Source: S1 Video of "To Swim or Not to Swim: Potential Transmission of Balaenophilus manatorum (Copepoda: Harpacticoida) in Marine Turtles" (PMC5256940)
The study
The authors ask how this small copepod, which lives on the skin of marine turtles, passes from host to host. They collected live specimens from captive loggerhead turtle (Caretta caretta) hatchlings, cultured them with turtle skin, and examined hatching, movement, limb morphology and feeding at different developmental stages.

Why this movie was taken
It records the hatching of nauplii (the first larval stage) from an egg-bearing female. Such females carry a pair of egg sacs. Females were taken from culture and kept singly in small Petri dishes of filtered seawater; hatching was filmed through a magnifying glass (20-40x) with a colour camera at 25 frames per second. There is a single view and no stain or fluorescent marker is described. An on-screen label says the female is attached to a turtle skin flake and that nauplii are starting to hatch. A red clock runs from 00:00:42 to 00:05:57, probably hours:minutes:seconds; the view changes between the first and last frames. No scale bar is seen in those frames.

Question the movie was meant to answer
How do the nauplii leave the egg sacs, and how do they behave, and where do they go, after hatching?

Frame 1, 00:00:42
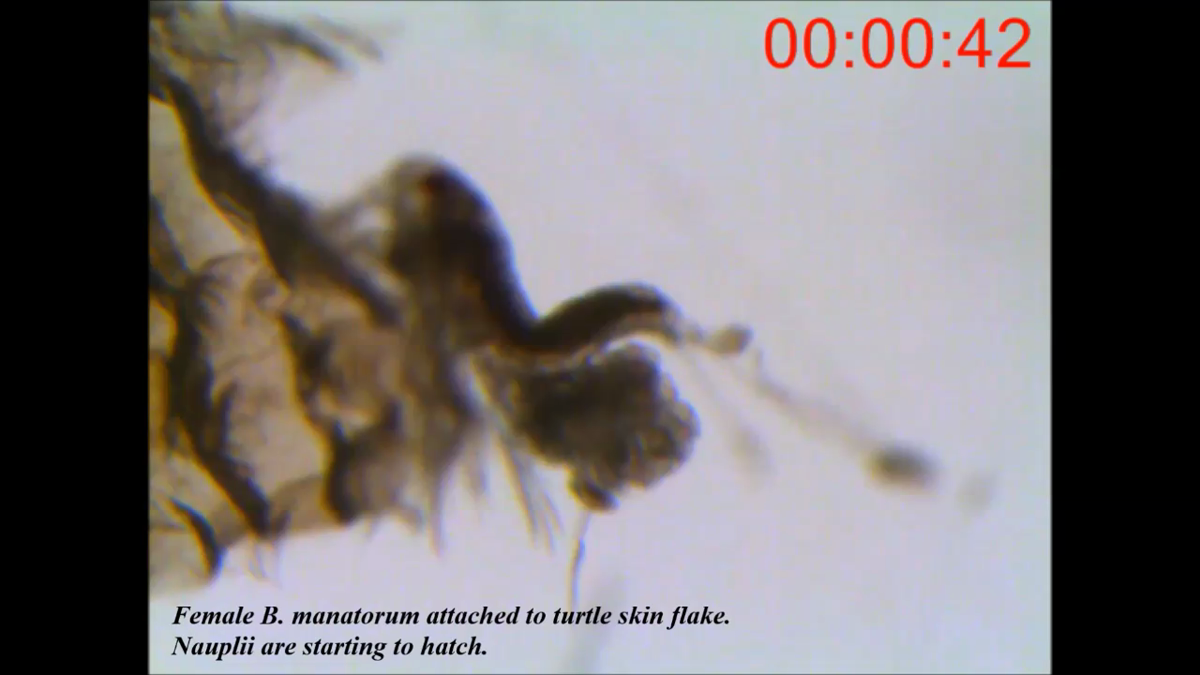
The system is a mother copepod, her brood and the host tissue they depend on. A *Balaenophilus manatorum* female clings to shed loggerhead skin, her front end pressed against the flake and her hind body arched into the water. A pigmented spot near the front is probably her naupliar eye, and the long tail setae trail behind with small particles, probably debris, caught on them. Harpacticoids typically hold on with clawed, grasping front limbs, which I cannot resolve here.

Beneath her hind body she carries the eggs, the paired sacs overlapping as one dense mass. Its knobbly outline reflects individual embryos packed under a thin covering. In other copepods, hatching usually involves water uptake that swells and bursts the egg membranes, followed by limb movements of the larva. A nauplius that swims could reach a new turtle through open water; one that only crawls would probably need skin contact between hosts, so its first movements bear directly on transmission.

The label says hatching is starting, yet the brood still looks largely intact and I see no unmistakable free nauplius. The small dark body projecting from the mass's lower edge could be an emerging larva, an egg or debris; only movement will tell.

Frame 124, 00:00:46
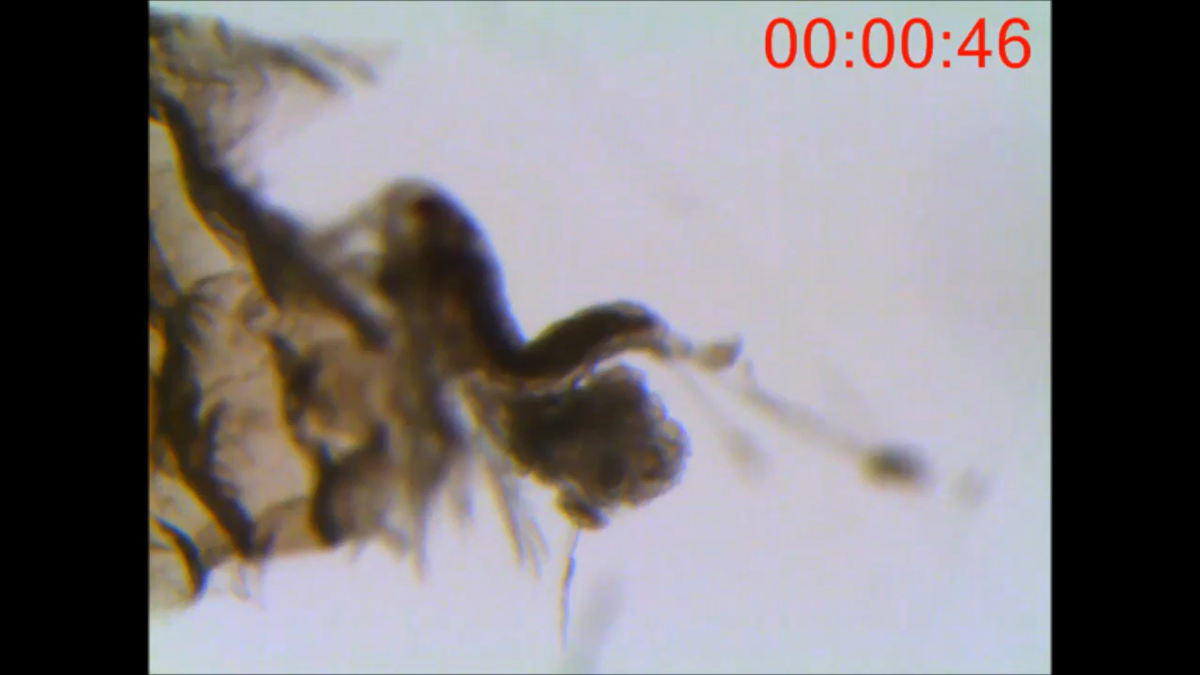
The female holds her grip and her brood stays whole over these four seconds, so no nauplius visibly leaves the eggs. Mother, skin flake and egg mass all shift together, which is movement of the preparation or the view rather than walking or swimming, and her arched posture hardly alters.

The dark body at the lower edge of the brood keeps its place relative to the eggs, with the fine thread still hanging beneath it. It shows no clear movement of its own, so it is not a free, active larva; it could still be a quiet, partly emerged nauplius, an egg or trapped debris. The knobbly outline of the mass has not clearly collapsed or lost an embryo. Any swelling of egg membranes or twitching of larvae inside is either too slight to resolve here or has not yet begun, and the mother's stillness gives no sign that she is shaking her young loose.

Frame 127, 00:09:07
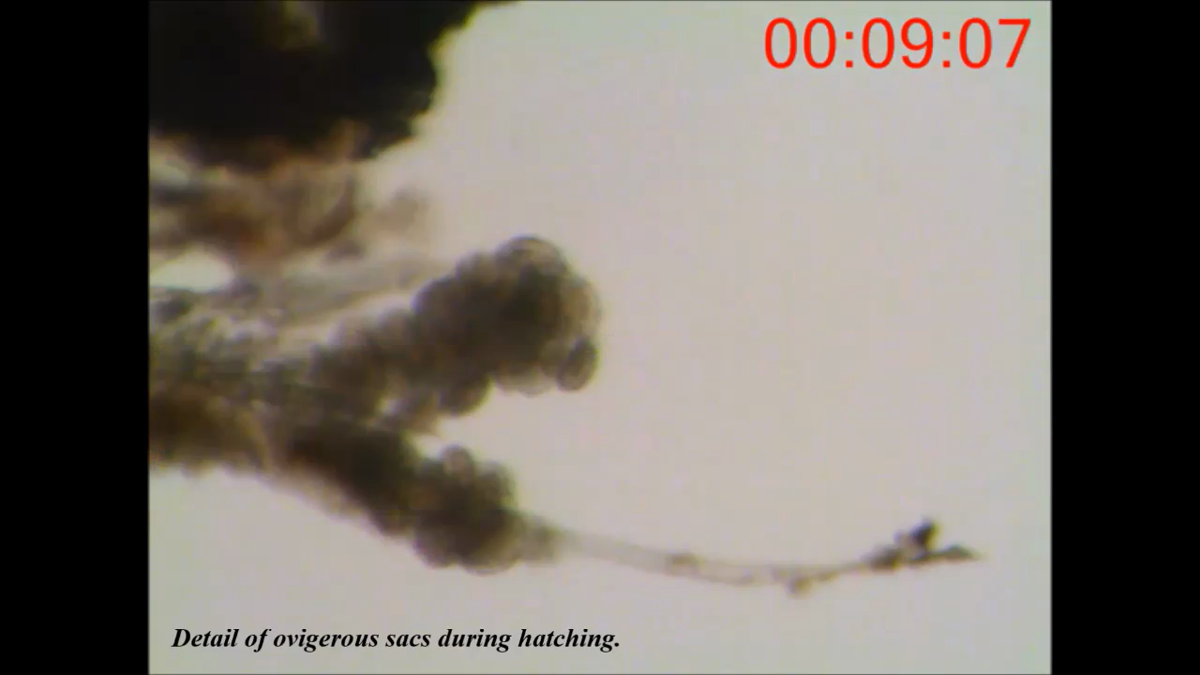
The brood now appears as two separate, diverging sacs, each a cluster of rounded embryos bulging past its neighbours. The movie has cut to a closer view, perhaps of another female or recording, so the spread and looser outline cannot be read as change in the first brood over eight minutes.

The label says hatching is under way, and the embryos at the free ends look loosely held. At the tip of one sac, an oval body with a dark centre and paler rim stands out from the mass, and a small sphere protrudes from the other. These could be eggs swollen with water, their membranes lifting off the nauplius inside, or larvae partly out; no limbs can be resolved. Most embryos remain packed together, which would fit larvae leaving one by one rather than the whole sac bursting.

No nauplius is visible in the open water. The long tail setae extend beyond the sacs, and could offer a crawling larva a path, but none is clearly on them.

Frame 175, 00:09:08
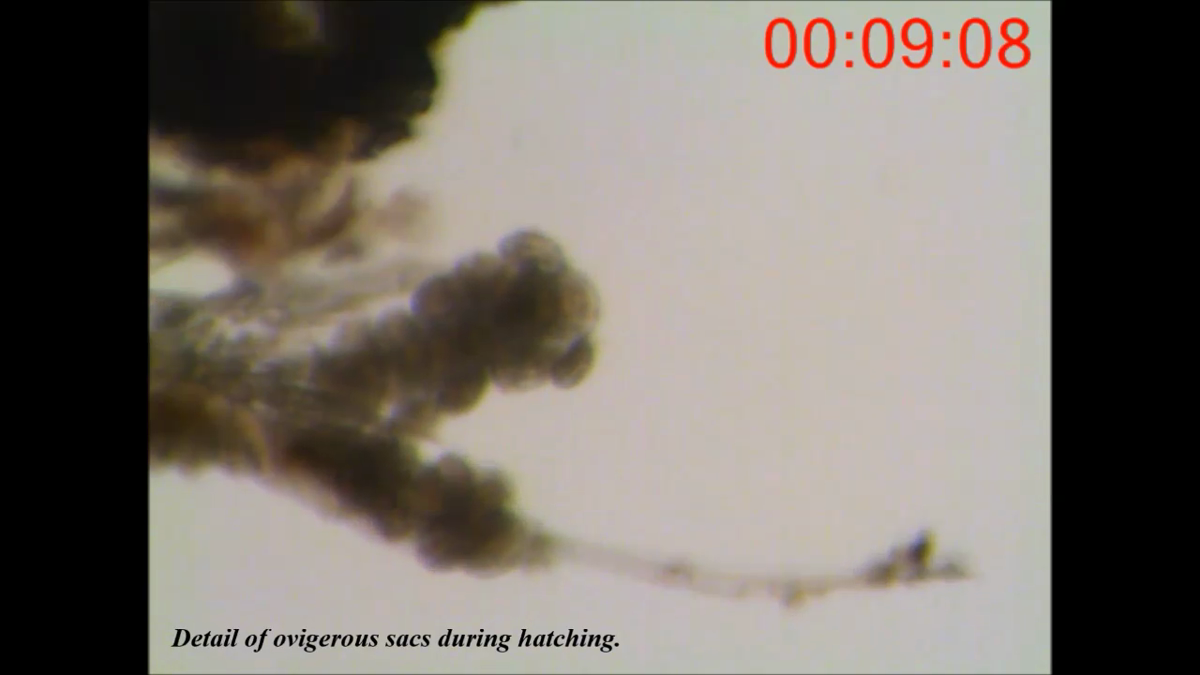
The brood stays in place for another second or so, and no nauplius escapes. The sacs spread slightly while the nearby skin flake stays put: one lifts, and the other sinks along with the tail setae. The view is therefore not simply shifting. The mother is probably flexing her hind body, although water drag or larvae pushing inside could also move the sacs. So small a movement does not amount to shaking her young out.

At the tip of the raised sac, one rounded embryo finally stands a little prouder of its neighbours, as it would if its covering were loosening or the larva inside were pushing. The sac could equally have rolled, showing the embryo more in profile. The oval body with the dark centre still rides with the sac and shows no stroke of its own, so it is either still enclosed or quiescent. If hatching is progressing here, the step that frees a larva has not yet been seen.

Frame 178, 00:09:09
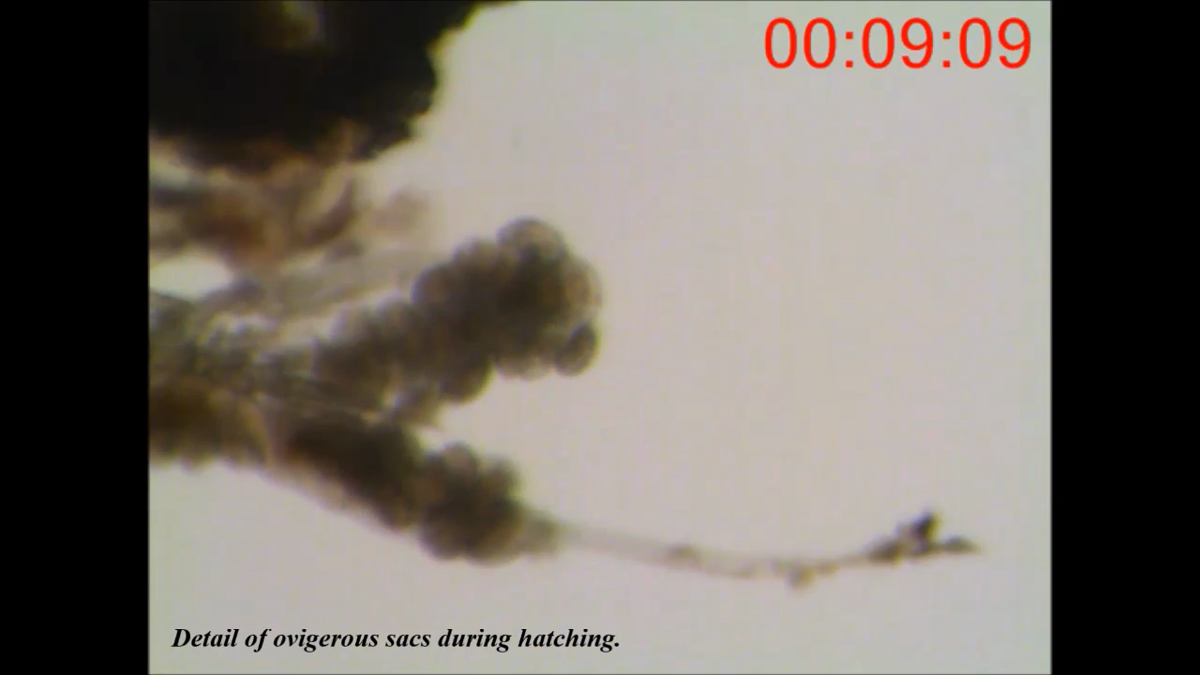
The mother flicks her hind body, carrying her brood with it, while no larva leaves the eggs. In about a tenth of a second both sacs and the tail setae lift together toward the skin flake, which stays put, and the setae tips travel about twice as far as the sacs. That pattern fits bending nearer the body better than larvae pushing inside one sac. The suddenness fits a muscle contraction better than a gentle water current, which would sway these trailing parts more slowly, so it favours the flexing suggested in the last note. Such a flick might refresh water around the embryos or help loosen them, but neither effect is visible.

The embryos keep their places within each sac. The rounded one at the raised tip still bulges without separating, and the dark-centred oval body rides along with its neighbours, showing no independent stroke. Whatever softening or swelling may be under way in the egg coverings, this brief movement adds no visible rupture and no free nauplius.

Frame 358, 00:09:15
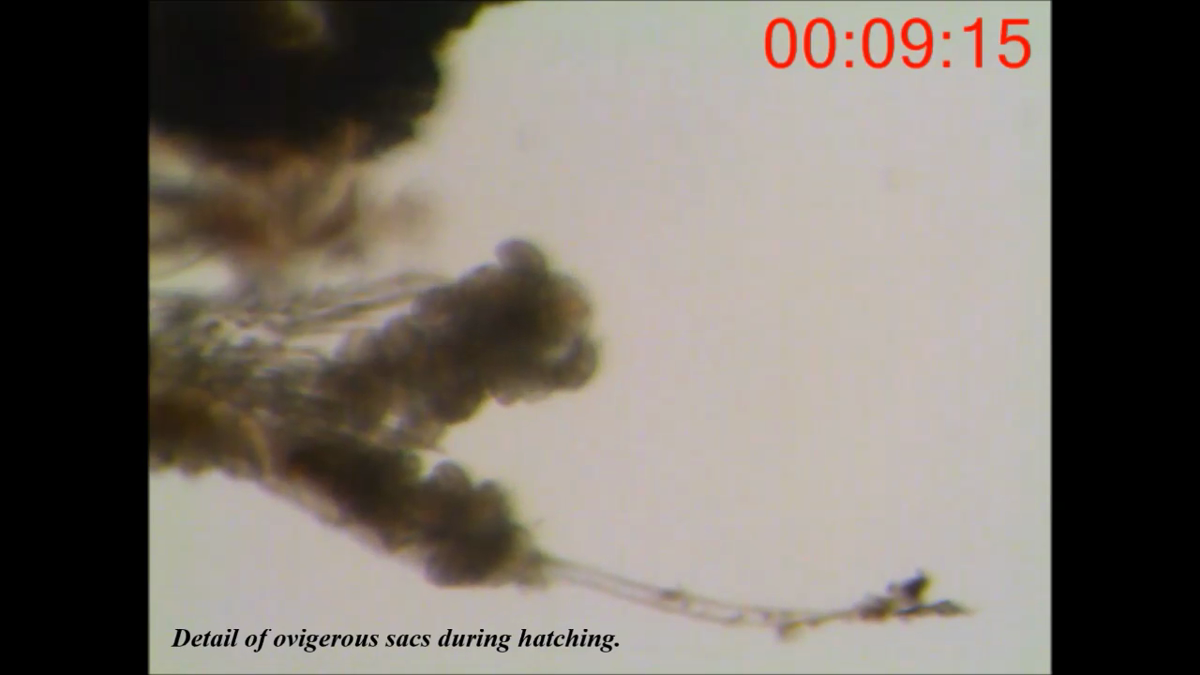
One embryo at the tip of the upper sac now shows the first movement clearly its own, probably a nauplius working loose. It sits as a rounded, pale-centred dome for nearly three seconds, then within about a third of a second, around 00:09:11 to 00:09:12, rises into a darker, curved body that leans back toward the mother. Over the next three seconds it straightens and broadens, and ends jutting out as a knob. Its neighbours hold their places, so sac rolling alone explains this poorly. So abrupt a rise would fit a covering giving way or a larva flexing hard against it, but no limbs or torn membrane are visible, and it stays attached to the brood.

The dark-centred oval body stays at the sac edge; its blurring at the end reflects a change of focus, not an event. The hind body meanwhile sinks away from the skin flake, lifts partway and sinks again, carrying both sacs and the tail setae, so the earlier lift has reversed without any vigorous shaking. The change confined to one embryo supports larvae leaving individually, by their own effort, though none is free yet.

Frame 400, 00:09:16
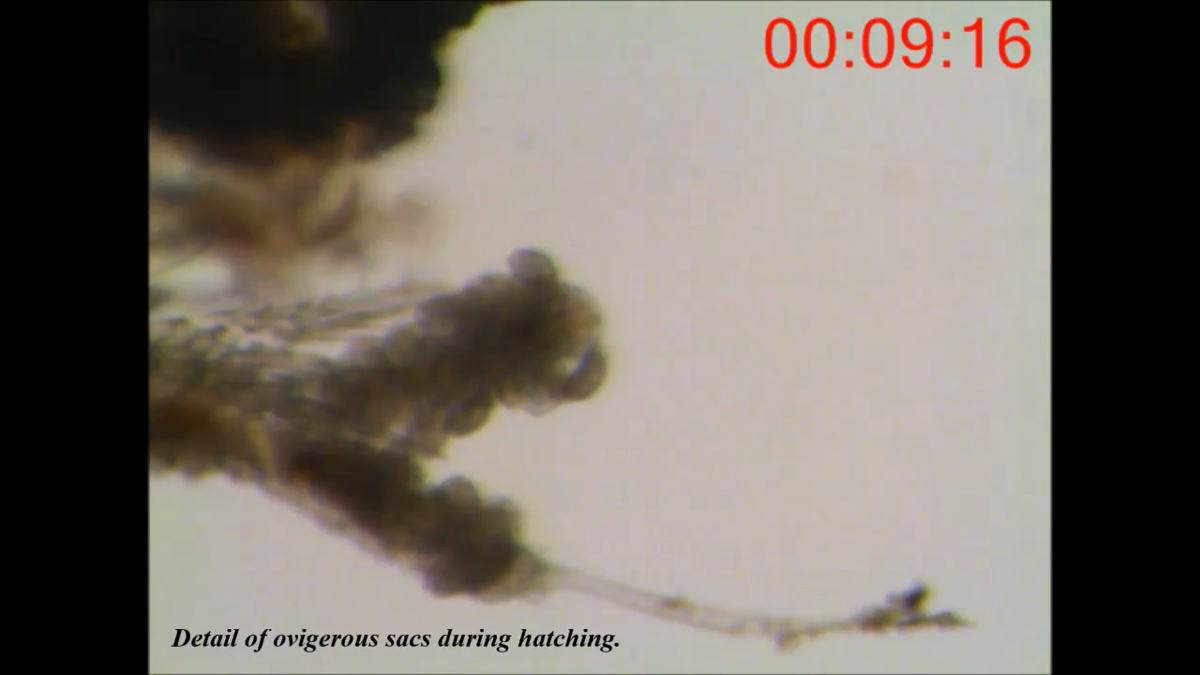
No larva breaks free in this second. The embryo that had pushed out of the upper sac's tip holds its new position as a rounded knob, narrowed where it meets the brood. It has not slipped back among its neighbours, so its displacement has lasted, but it makes no further stroke. A pause between efforts would fit a nauplius still held by its egg covering or the sac's remains, though a loosened, unhatched egg could look the same.

As focus sharpens, the dark-centred oval body reappears at the sac edge, with a pale gap between it and the mass. That confirms its earlier blurring was optical. A faint, angular fringe beside it could be emptied egg membrane, but no rupture was seen to produce it.

Both sacs and the tail setae sink a little farther from the stationary skin flake, continuing the slow drift of the mother's hind body. This gentle carriage gives no sign that she is expelling her young.

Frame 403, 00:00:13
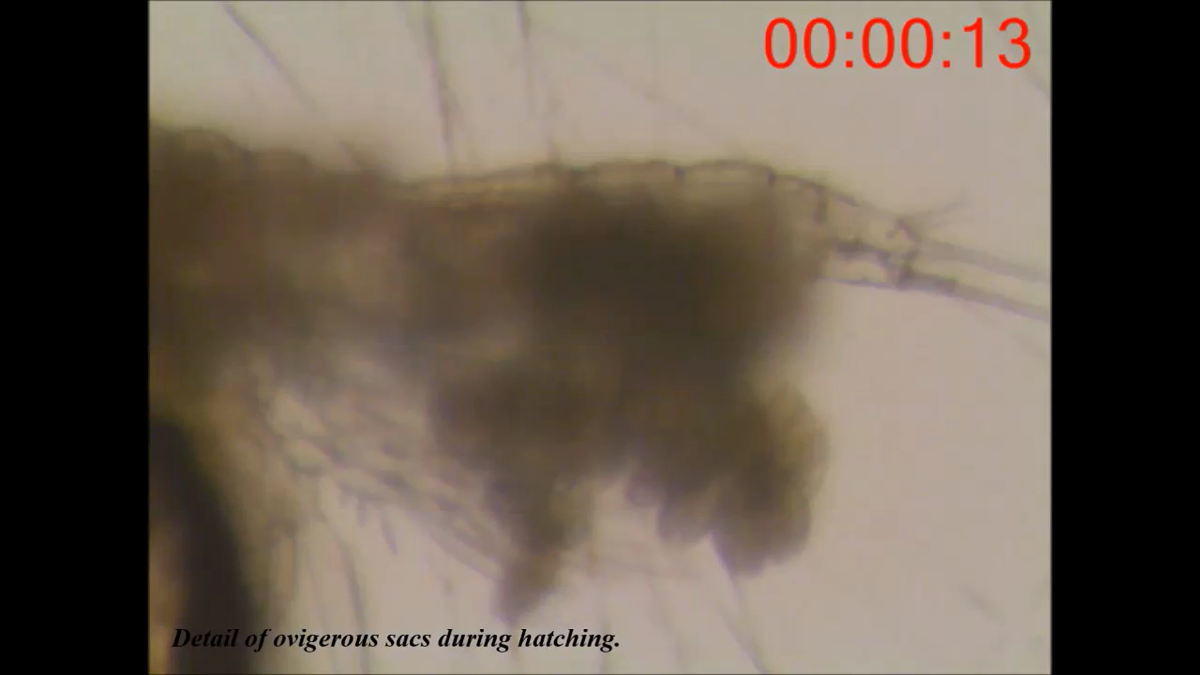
The mother's jointed hind body now shows how she carries and can move her brood, but no nauplius is seen leaving. The clock has reset and the view has cut to a side-on recording, possibly of another female, so the protruding embryo's fate is unknown and the sacs' altered shape is not a hatching event.

Thin, translucent cuticle is divided by joints along her back and ends in the tail branches bearing long setae. Such a body could flex as a series of segments, which makes the earlier bending plausible. The brood hangs beneath it, with bristly filaments in front that are probably leg setae.

The brood's free edge is ragged, with several elongated lobes and one tapered projection hanging below. These could be embryos loosening or larvae partly out, but also eggs seen in profile or emptied coverings. Much of the mass is out of focus, so limbs and membranes cannot be resolved, and only independent movement would identify a larva.

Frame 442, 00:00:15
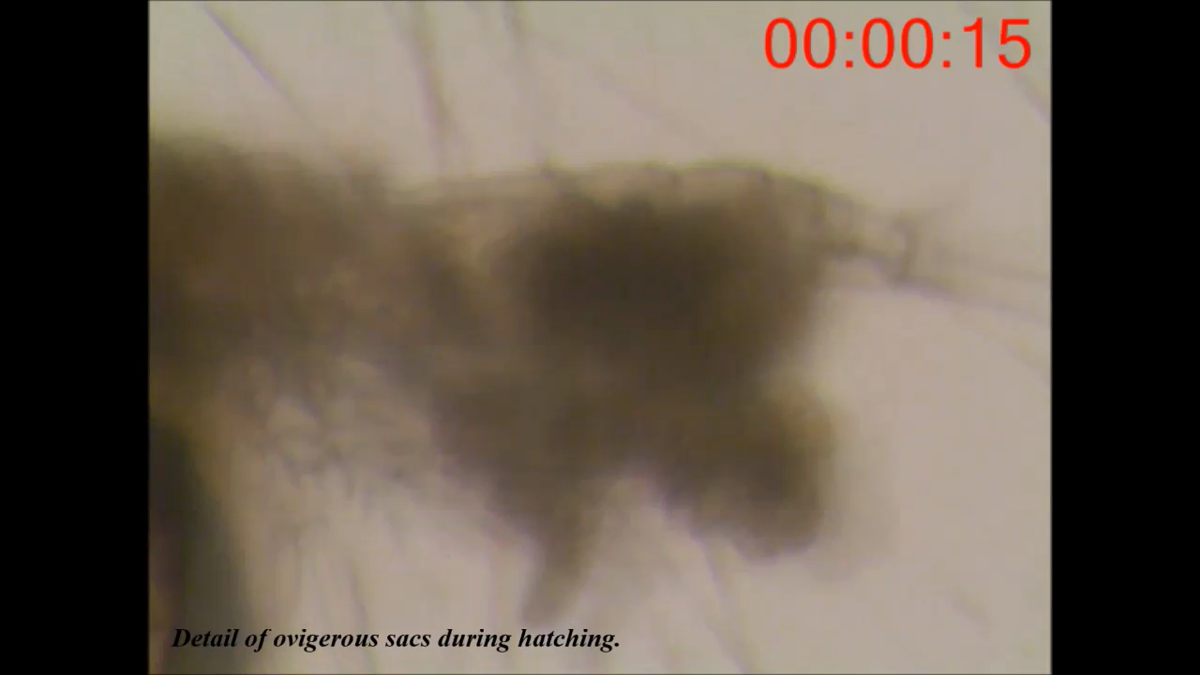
The tapered body hanging below the brood now moves in a way that fits a living larva, making it the best candidate here for a nauplius partly out of its egg. Its free end swings toward the mother's tail, back toward her head, then tailward again, all within about 1.3 seconds. Early on it looks kinked and thickened near its base, then slender, then blunt. The mother's jointed back stays almost still and the neighbouring embryos barely shift, so her flexing or drift of the view explains this poorly. It is as dense as the embryos, whereas her legs beside it are thin and clear. A larva bending to work its hind end free is probable, but no limbs are resolved, and a loose egg covering swaying in a local current, or one of the mother's legs, could look similar.

The rounded embryos at the rear tip stay attached; their outlines and the cleft between them emerge mainly as focus sharpens. The final softening of the whole brood is loss of focus, not rupture. No nauplius has been seen to detach.

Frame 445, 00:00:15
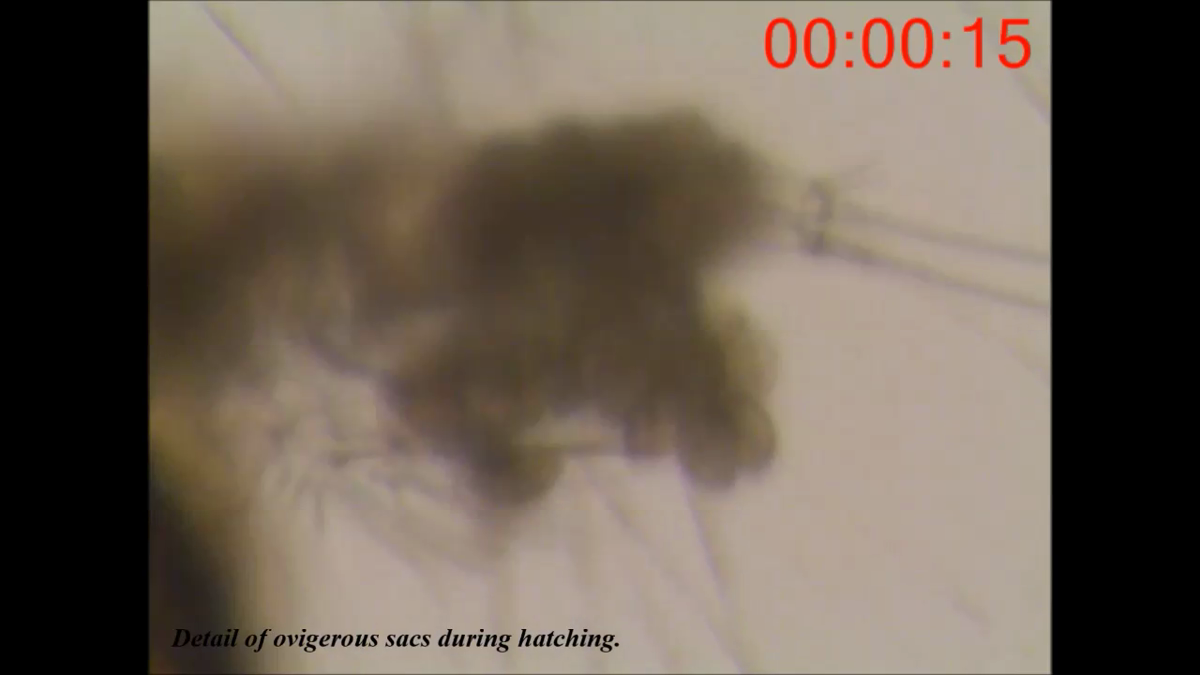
The mother makes the main movement here, a jerk of her hind body in only about a tenth of a second that carries the brood with it. Her tail branches and both sacs move forward and toward her back by more than an embryo's width, while the trunk nearer her head lifts far less and specks and threads in the surrounding water stay put, so the view has not shifted. She therefore bends about a point farther forward. The brood's outline now covers the jointed back, so she may also roll, though focus has changed too. Muscle contraction is the likeliest cause of so sudden a movement, though a push from the skin flake is possible.

The tapered projection is no longer visible; a blunt lobe occupies roughly its place. A larva could have drawn back, but the movement could equally have turned it end-on or hidden it, so this neither confirms nor excludes a partly hatched nauplius. The rounded embryos at the rear tip ride along attached, clearer now that they are in better focus. A thin, straight strand between the lobes is probably a seta or part of a leg. Even this stronger jolt frees no visible nauplius.

